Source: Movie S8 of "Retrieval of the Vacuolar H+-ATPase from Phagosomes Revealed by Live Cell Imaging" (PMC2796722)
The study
The authors feed yeast to Dictyostelium discoideum amoebae and film the cells to follow the vacuolar H+-ATPase (V-ATPase), a proton pump, on membranes of the phagocytic pathway.

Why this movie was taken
It shows cells confined under a thin agarose layer, slightly dried so that it presses more strongly on them. Living Saccharomyces cerevisiae had been added about 6 h earlier. The cells (strain AX2-214 background) express VatM-GFP (green, a transmembrane subunit of the V-ATPase, found on endosomal, phagosomal and contractile vacuole membranes) and mRFP-α-tubulin (red, microtubules), according to the movie caption; the matching figure legend names different markers. No label on the yeast is mentioned. Single view, spinning-disc-type Perkin-Elmer UltraView confocal, 100x objective. Frames on this system were taken every 0.5 or 1 s; which applies here is not stated. No clock or scale bar is visible in the frames supplied.

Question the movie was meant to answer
In a confined cell, what happens over time to a yeast-containing phagosome and to the V-ATPase signal on membranes, and where do microtubules lie relative to that signal?

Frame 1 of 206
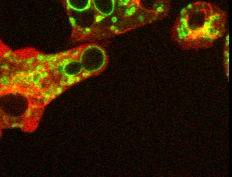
Dictyostelium amoebae engulf yeast by phagocytosis, and the plasma membrane that closes around the prey becomes the phagosome membrane. Vesicles then deliver V-ATPase, which uses ATP to pump protons inward and acidify the lumen for digestion. From other work, the pump is later retrieved, the compartment returns towards neutral, and the indigestible remains are exocytosed. VatM-GFP reports where the pump is, not pH itself. Microtubules may guide the vesicles that deliver or remove it. The movie asks how a phagosome and its pump change in a flattened cell.

The large amoeba already holds a pump-bearing phagosome. VatM outlines two adjoining unlabelled lobes, probably a budded yeast, at the cell's tapered end, while many VatM-positive vesicles crowd the cytoplasm behind it. Broad, organelle-poor protrusions at the opposite side suggest that the phagosome sits at the rear, though one frame cannot show direction. The neighbour above also carries VatM-rimmed phagosomes. Other round, dark bodies lack a continuous VatM rim and could be nuclei or pump-poor phagosomes. The mRFP signal includes fibre-like strands but also fills the protrusions, which could be unpolymerised tubulin; given the conflicting legend, its identity stays provisional.

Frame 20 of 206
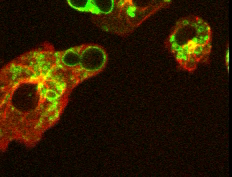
The large amoeba reorganises its cell body while its yeast phagosome stays at the tapered end and keeps a continuous VatM rim; only the smaller lobe pivots slightly around the larger one. So the pump shows no clear net loss here. The mRFP strands now resolve into an aster radiating from one focus at the edge of the large dark body and curving around it. This supports the tubulin label and makes that body probably the nucleus, with its attached centrosome, rather than a phagosome.

VatM-positive vesicles gather around the focus, and a larger ring-shaped compartment becomes distinct among them. It could be an endosome or a contractile vacuole element. Microtubule motors probably help hold the vesicles there, though proximity alone does not show transport. Vesicles also fill the flank beside the nucleus as the organelle-free protrusion there is absorbed.

In the neighbour above, VatM-positive membranes accumulate between two phagosomes, by clustering or possibly crowding as that cell edge retracts.

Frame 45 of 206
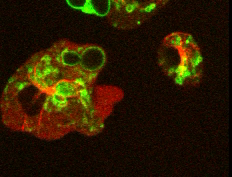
The large amoeba changes polarity: its far end retracts while repeated smooth, organelle-free lobes push out from the flank below the phagosome. The lobes appear abruptly, and organelles later fill the earlier ones, as expected of blebs: pressure from confinement probably lifts membrane off the actin cortex and cytosol rushes in. Uniform mRFP without fibres there fits unpolymerised tubulin. The phagosome hardly moves as the cell body gathers beside it, weakening my earlier idea that it marks a stable rear. Its VatM rim persists, so no clear pump loss.

The microtubule aster keeps its single focus on the nucleus. The nucleus becomes bilobed, then single and irregular again, with mRFP strands crossing or indenting it; microtubules probably deform it under compression, and the single persistent aster argues against mitosis. Microtubules now arc around a dense VatM cluster beside the centrosome, near the persisting ring-shaped compartment, perhaps holding these membranes together.

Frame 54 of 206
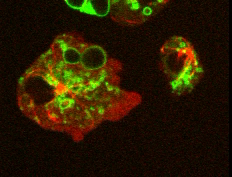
The large amoeba consolidates its new polarity: the far edge keeps retracting, bringing nucleus and centrosome forward together, while the main bleb lengthens and vesicles enter its base. Smaller organelle-free blebs also appear beside the phagosome and on the underside, so pressure probably still breaks through weak cortex at several sites.

The microtubule-encased VatM cluster first elongates, then opens into a band reaching from the centrosome toward the protruding flank. Microtubules splay along and through this band, so the cage I described was a brief arrangement. Motors could be spreading the vesicles, but cytoplasmic flow into the blebs would also carry them. The ring-shaped compartment stays beside the centrosome, perhaps tethered there.

The phagosome's smaller lobe becomes angular on its nucleus-facing side, then rounds up again. Its membrane may have been pulled briefly away from the stiff yeast wall, by microtubule motors or by surrounding flow; neighbouring VatM membranes touch it, but no fusion or budding is resolved. The rim remains continuous.

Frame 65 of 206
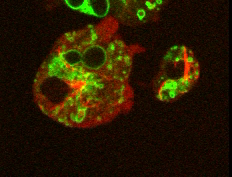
The large amoeba shifts its protrusion site again, so its polarity was less settled than I said. The earlier main bleb shrinks back, while a broad organelle-free bleb appears abruptly beside the phagosome's larger lobe, lengthens into a finger, then withers. Another bleb follows toward the neighbour. VatM-positive vesicles spread into the cytoplasm beyond the larger lobe as the opposite edge retracts and nucleus and centrosome advance. The phagosome barely moves, so it ends up enclosed within the cell body.

The phagosome's smaller lobe draws into a point on the side away from its partner and holds that shape. mRFP strands pass its tip and underside toward the centrosome, and a dense VatM cluster packs against it. This strengthens the idea that motors pull membrane off the rigid yeast, though crowding could also deform it. The rim stays continuous, with no visible budding.

The ring-shaped compartment, if still the same one, lengthens and moves away from the centrosome, weakening my tethering idea.

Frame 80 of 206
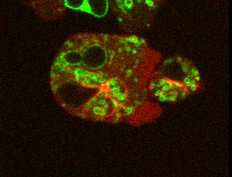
The large amoeba advances toward its small neighbour: its opposite edge retracts while organelle-free blebs merge into a broad front there. That front flattens where the cells meet, and another bleb emerges beside the contact, probably where resistance is lower. The phagosome barely moves, so the advancing body leaves it nearer the rear.

The centrosome moves forward, and the nucleus tapers toward it. Microtubule bundles first cross or overlie the nucleus, then run along its sides, suggesting that they link the two and transmit pulling forces. VatM membranes briefly form spokes from the centrosome, then gather into clusters bordered by curved microtubules. The cage-like arrangement therefore recurs; minus-end-directed motors such as dynein could gather these vesicles, though crowding may contribute. A ring-shaped compartment reappears beside the centrosome, but I cannot confirm that it is the earlier one.

The phagosome's smaller lobe stretches to a point, then rounds again, without resolved budding or loss of its VatM rim. The deformation is thus reversible and not yet evidence of pump retrieval.

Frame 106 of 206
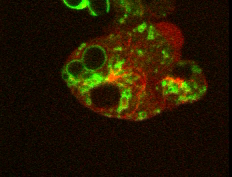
The large amoeba keeps advancing, and its body spreads along its small neighbour as blebs are absorbed. Vesicles enter the former organelle-free front, and a large new bleb then erupts beside the contact. The rear narrows around the phagosome, whose smaller lobe pivots around the nearly stationary larger one. Both keep a continuous VatM rim, so the pump shows no visible loss.

The nucleus slides forward beneath the centrosome and loses its taper, as expected if tension between them relaxes, although cytoplasmic flow could also carry it. The VatM clusters bordered by microtubules loosen; vesicles first line up along strands pointing frontward, then gather mainly behind the centrosome and beside the nucleus. A long microtubule arc finally curves around the nucleus's front side, probably bent by confinement.

The elongated ring-shaped compartment beside the nucleus contains mRFP signal, unlike the dark phagosome lumen. It may therefore be a membrane loop surrounding cytosol, though out-of-focus signal could mimic this. A small VatM ring also appears beside the smaller lobe; its origin is unresolved.

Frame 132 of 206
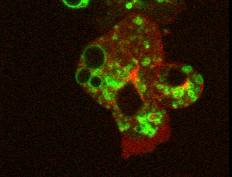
The large amoeba changes direction again. Its old front bleb withers to a thin projection and is gone, while organelle-free blebs break out of the opposite flank, merge and enlarge. VatM-positive vesicles then pour in behind them, as expected if pressure-driven cytosol carries organelles forward.

The nucleus is drawn toward the new bleb but tapers back to the nearly stationary centrosome, with microtubules along its side; the centrosome probably acts as an anchor against the flow. The ring with mRFP inside, apparently the same one, returns to the centrosome and is then swept into the bleb with the vesicles. A second VatM cluster stays between centrosome and phagosome.

The small VatM ring at the rear slides behind the smaller lobe and fades by about frame 118. A different compartment appears on the nucleus-facing side, in the angle between the two lobes: flattened at frame 112, it becomes round by 128 with a continuous rim and a lumen darker than the lobes', so it probably holds fluid rather than yeast. It may be a filling contractile vacuole or a pump-rich vacuole separating from the phagosome, but no fission is resolved. Both phagosome lobes keep their VatM rims.

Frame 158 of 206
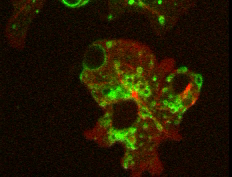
The large amoeba opens the smaller phagosome lobe to the outside. The lobe keeps a closed VatM rim through frame 150; at 151 a gap appears in its outward wall, at 152 only an inward-facing cup remains, and by 153 the cup flattens into a VatM-lined strip of cell margin. Opening within about two frames fits exocytosis of a pump-bearing compartment, perhaps forced by pressure. By about frame 157 a faint round body begins to show just outside, probably the released yeast seen by weak autofluorescence.

The larger lobe stays in place, but its outward-facing rim dims from about frame 136, before that release, to little above the lumen's level, while its inward rim and the vesicles stay bright. Tilted membrane, local pump loss or an early opening there could each explain this. The small dark compartment beside the smaller lobe shrinks away at 133–135, by emptying or leaving focus. Another, probably also fluid-filled, grows from about frame 142 at the edge of the vesicle cluster.

Meanwhile the amoeba keeps advancing in its new direction as the old front rounds and retracts. VatM vesicles and the mRFP-containing ring enter a side bleb, then swing back under the nucleus and into another bleb. The centrosome follows forward, so it is not a fixed anchor. Vesicles finally line up along a microtubule bundle from the centrosome, compatible with motor transport.

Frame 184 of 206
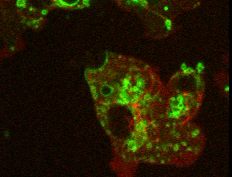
The large amoeba opens its remaining phagosome lobe. The faint outward rim strengthens slightly at frames 171–174, when a complete ring is visible, then is lost at 176–180, leaving a concave, VatM-lined cup at the surface. The yeast does leave its compartment: the smaller faint body, probably autofluorescent yeast, now lies clearly outside, beside the larger lobe. As the cup opens, a larger faint body remains within its curve, still next to the smaller one. So the amoeba is uncovering yeast that stay almost where they were, rather than ejecting them.

The cup keeps bright VatM, so pump retrieval was incomplete at release. In other work, V-ATPase is normally removed before constitutive exocytosis [PMC5900056], so this looks like premature release, which confinement may have forced. The brief ring favours a thin or tilted membrane over lasting pump loss on the outward face, though an earlier partial opening is not excluded.

The small, dark, VatM-rimmed compartment between the vesicle cluster and the cup becomes round and persists. Its very dark lumen suggests fluid; it could be a contractile vacuole or carry recycled pump.

VatM vesicles beneath the nucleus swing to its side and form a column along centrosomal microtubules, while others enter the merged blebs. In the small neighbour, vesicles pack beside its own mRFP focus within curved microtubules, repeating the cage-like arrangement.

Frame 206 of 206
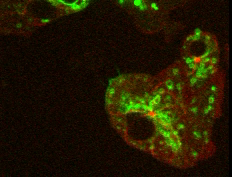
The large amoeba absorbs the opened phagosome into its surface and withdraws from its former meal. The cup flattens and everts into a smooth, rounded margin by about frame 192, and VatM stays along that margin instead of vanishing with the cup. Two faint touching bodies, probably the released yeast seen by autofluorescence, remain where the phagosome had been as the cell edge recedes. A thin VatM-positive fibre trails from the margin toward the larger body, probably a retraction fibre that had adhered to it; this supports pump-bearing membrane inserted into the plasma membrane, though contractile vacuole membrane beneath could add signal. The pump probably awaits retrieval by endocytosis, which is not resolved.

The small dark compartment loses its lumen within about two frames (189–191) as the cup flattens. A contractile vacuole emptying could do this, as could loss of focus.

The trailing lower bleb withdraws, and the nucleus becomes rounder with the centrosome at its edge. VatM vesicles settle into two bands diverging from the centrosome along microtubules, so clustering is again replaced by alignment.

The small neighbour's nucleus and centrosome move away from the large amoeba, and its packed vesicles loosen but follow the centrosome. The boundary between the cells becomes indistinct, so they may overlap; the clear gap that once separated them argues against one binucleate cell throughout.

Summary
Dictyostelium holds swallowed yeast in phagosomes whose membrane carries the V-ATPase, a proton pump that acidifies the lumen. The movie spans about 1.7 or 3.4 min, depending on the frame interval.

From frame 1 to at least frame 132, the large amoeba's two phagosome lobes kept closed VatM rims while the cell body reorganised around them; the larger lobe hardly moved throughout. Organelle-free blebs, probably driven by confinement pressure, changed the cell's direction repeatedly: toward the small neighbour (frames 65–106), then through the opposite flank (by 132). Vesicles filled the blebs afterwards. The nucleus and centrosome followed, and VatM vesicles alternated between clusters bordered by curved microtubules and files along them.

The smaller lobe opened outward at frames 151–153, leaving a VatM strip at the cell margin. The larger opened as a VatM-lined cup at about 176–180, which everted into the surface by about 192. Two faint touching bodies, almost certainly the yeast, were left outside as the cell withdrew.

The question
Largely answered. The amoeba exposes its yeast while the phagosome membrane still carries abundant pump, and VatM then lies along the cell margin (206). In other work, the pump is normally retrieved before constitutive exocytosis [PMC5900056]; in the study's companion film of such a release (S5), the phagosome loses its VatM rim well beforehand. This release therefore looks premature, probably favoured by confinement, although no unconfined cell is shown here. The larger lobe's outward rim dims from about frame 136, so partial local loss, tilt or an earlier opening remains possible. Retrieval from the surface afterwards is not resolved.

Microtubules radiate from a centrosome on the nucleus. They curve around VatM vesicle clusters (80) and run along vesicle bands (158, 206), but form no obvious basket around the phagosome. Their position fits vesicle transport without proving it, and the conflicting legend leaves the tubulin label strongly supported rather than certain.

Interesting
1. The two lobes probably hold one mother yeast and its bud. Their centres stay a nearly constant distance apart while the smaller pivots, the waist between them is dimmer than either rim rather than doubled, and the two bodies still touch after release. The lobes open about 25 frames apart, so two phagosomes around adhering yeast remain possible. Moderately sure; label the yeast wall and add a fluid dye to see whether one opening fills both lobes.

2. Small, dark-lumened VatM compartments form near the phagosome and vanish within a few frames (112–135 and 142–191). They lack the lobes' faint yeast signal, so they probably hold fluid. They could be contractile vacuoles, whose pump-bearing bladders fill and discharge [PMC7262877], or vacuoles separating from the phagosome, as companion film S9 describes before premature exocytosis. Low confidence; combine a contractile vacuole marker with fluid dye loaded into the phagosome.

3. Vesicle clusters bordered by curved microtubules form and loosen repeatedly, also beside the neighbour's centrosome. Dynein could gather the vesicles, or compression could bend microtubules around them. The pattern is fairly certain, its cause is not; compare dynein inhibition, nocodazole and unconfined cells while tracking vesicles.

